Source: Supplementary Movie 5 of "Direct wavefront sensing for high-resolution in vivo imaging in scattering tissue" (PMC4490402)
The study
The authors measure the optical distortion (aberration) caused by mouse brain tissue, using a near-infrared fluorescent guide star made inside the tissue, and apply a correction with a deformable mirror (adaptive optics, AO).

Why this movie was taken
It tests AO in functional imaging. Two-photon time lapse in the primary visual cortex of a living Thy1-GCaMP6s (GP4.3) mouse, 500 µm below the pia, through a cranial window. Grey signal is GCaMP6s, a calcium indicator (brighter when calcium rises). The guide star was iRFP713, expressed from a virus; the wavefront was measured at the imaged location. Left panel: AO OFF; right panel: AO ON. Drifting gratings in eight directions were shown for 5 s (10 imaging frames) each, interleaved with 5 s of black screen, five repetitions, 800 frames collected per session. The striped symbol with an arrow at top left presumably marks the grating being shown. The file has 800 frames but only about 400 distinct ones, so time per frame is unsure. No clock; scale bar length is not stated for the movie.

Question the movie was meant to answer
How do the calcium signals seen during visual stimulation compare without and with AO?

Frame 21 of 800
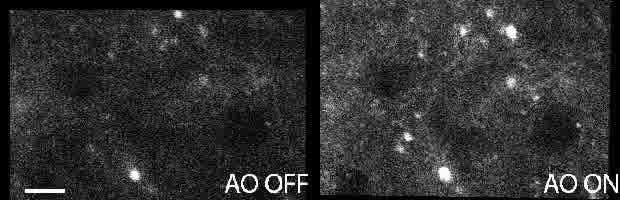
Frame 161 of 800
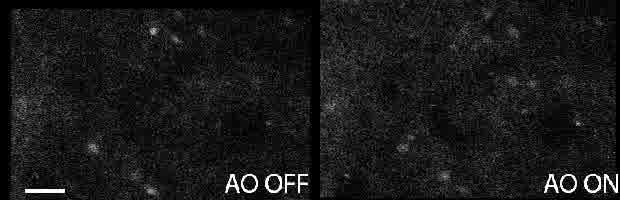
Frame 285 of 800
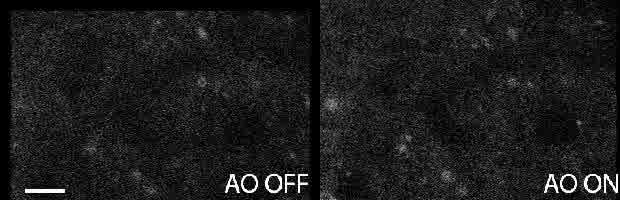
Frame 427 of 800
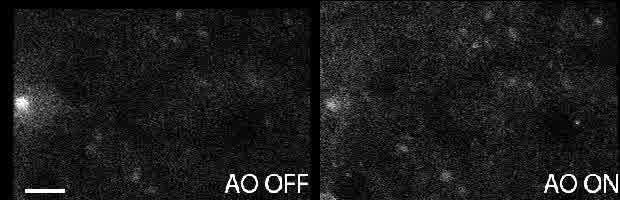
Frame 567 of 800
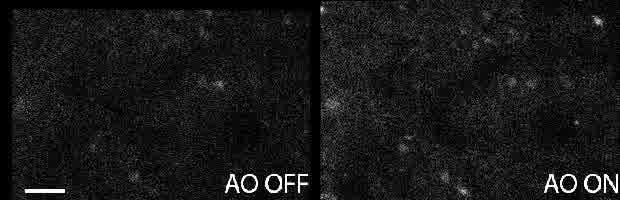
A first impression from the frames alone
A process that lights in the black screen after vertical-bar gratings: a possible offset response. In the sampled AO ON frames this spot is conspicuous in the black screens after the leftward or rightward grating (21, 23, 46, 183, 343, 365, 525, 685, 689; weaker at 206). It is dim in most black screens after later gratings (69, 160, 229, 285, 320, 427, 548) and during downward or upward gratings. AO OFF shows the same member, more faintly, at 23, 343 and perhaps 365. The notes treat such events as spontaneous. Locking to the end of two opposite directions would instead suggest an offset or rebound response, in an axon or dendrite, to removal of vertical bars. Grating order never changes, so position in the cycle is an alternative. The spot is also bright at frame 1, before any stimulus, so it has some ongoing activity.

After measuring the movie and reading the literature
A brain fibre that lights when stripes vanish
One thin nerve-cell fibre in mouse visual cortex tends to light up one to three seconds after moving stripes are replaced by a black screen, in about 4 of every 10 trials in two separate recordings, and a preference for vertical stripes is not shown.

What cannot be tested comes first: gratings always ran in the same order and always ended in black, so neither orientation nor the cause of an offset response can be isolated here.

The first reader saw a spot that was bright in black screens after left or right gratings and proposed a response to removal of vertical bars. The spot is real and independent of its partner 3 um away. Correlation maps show it as the bright end of a neurite about 25 um long, visible as a tail in frames 23 and 525.

The panels are separate sessions. In both, unsubtracted signal is highest 1-3 s after grating offset, and this survives correction for choosing the window (p=0.006 AO ON, 0.002 AO OFF). Offset events occur in 17 of 39 AO ON trials and 15 of 39 AO OFF trials. In AO OFF, 16 of 22 events fall in the first three blank seconds. Most other spots do the reverse: 55 of 60 and 59 of 60 are brighter during gratings, and this is the only spot that passes a blind search in both sessions.

Several measurements weaken this. AO ON event counts are marginal (17 of 38; p=0.04 to 0.08 across thresholds), with an equally large peak late in the grating. AO OFF locking depends on large events (rank p=0.037) and is absent in its last repetition. Nine AO OFF frames are displaced, all in the blank, though replacing them leaves p=0.0002. I therefore claim an unreliable offset response in one neurite, not a robust one.

The vertical-bar claim is not established. Events follow eight of eight directions in AO ON and seven of eight in AO OFF. Vertical trials exceed all others in AO ON amplitude (p=0.001) but not AO OFF (p=0.13), and in neither session exceed the next two directions shown (p=0.15, 0.34). Responses decline along the fixed order in both, so position in the cycle explains the pattern equally well.

Darkening, release from suppression and rebound all remain possible; no test here separates them. Axon or dendrite is unknown.

The paper does not discuss this neurite, but Figure 3b plots a clearer example, ROI iii at 400 um, which I recovered in Movie 4; Movie 6 has none among 60 spots per panel. OFF-dominated cells are common in mouse V1, and delayed activity after grating flashes is reported. What is left as new is a second, weaker example.

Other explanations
1. Offset response specific to vertical bars (first reader), about 8%. For: ON amplitude vs all others p=0.001, OFF event counts p=0.027. Against: OFF amplitude p=0.13; offset events follow 8 of 8 directions ON and 7 of 8 OFF; vertical does not exceed the next two directions in the fixed order (p=0.15 ON, 0.34 OFF); response falls with position in the cycle (Spearman -0.55, p=0.0003 ON; -0.32, p=0.049 OFF). Order and orientation cannot be separated.
2. Spontaneous activity only, about 12%. For: bright at frame 1; many unlocked ON events; the marginal ON counts. Against: same best window in both sessions after window correction.
3. Neuropil subtraction. It inflates blank preference (ON p=0.0004 with, 0.05 without), but locking was tested without it. Rejected for locking.
4. Movement or refocusing at the screen change, about 5%. Displaced frames (2 px or more): 0 of 400 ON; 9 of 400 OFF, all in blank phases 6-9, which is a concern, but replacing them leaves p=0.0002. LL, 3 um away, does not follow. Axial shift not measurable.
5. Monitor light. Surroundings are darker in the blank. Rejected.
6. Calcium decay from a late-grating response: possible in ON, where phases 3-4 are raised; not in OFF, low (9-12) until offset.

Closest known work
Nearest: PMC4490402 (source, opened), Fig. 3b ROI iii: same stimulus, offset-locked neurite at 400 um; in movie 4 its largest value falls in one phase of 10 in 25/39 trials. Left as new: a second, less reliable example at 500 um, present in both sessions.
PMC4537103 (passages opened): delayed, orientation-selective V1 activity lasting about 2 s after a grating flash. Same: activity seconds after a grating. Differs: 17-50 ms flash, grey interval, cell bodies, awake mice.
PMC9072422 (passages opened): mouse V1 GCaMP6s, 55% of cells OFF. Same: responses to darkening are common. Differs: receptive-field mapping of cells.
PMC4712148 (passages opened): mouse LGN ON/OFF cells; cites suppressed-by-contrast cells from others, found none.
PMC8918919 and PMC12893793 (passages opened): LP axons and mean-luminance coding in V1; no offset result in passages read.

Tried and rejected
Vertical blanks vs other blanks, circular shifts: p about 0.025-0.05 per session; offset step vs other directions p=0.32 ON, 0.04 OFF. Kruskal-Wallis over directions, whole blanks: 0.39 and 0.39; first 3 s: 0.03 ON, 0.41 OFF. Pooled vertical counts 13/20 vs 19/58, p=0.017, not relied on because of order and because the idea came from the ON data. First motion estimate (OFF, up to 61 px) was unreliable; a bounded search replaced it. First blind search used 1000 shuffles and a p floor that hid the BH hits; 20,000 shuffles corrected this. Whole-blank preference after subtraction discounted. Positive controls: LL up-left response in both sessions, bottom spot grating response, ROI iii offset response.

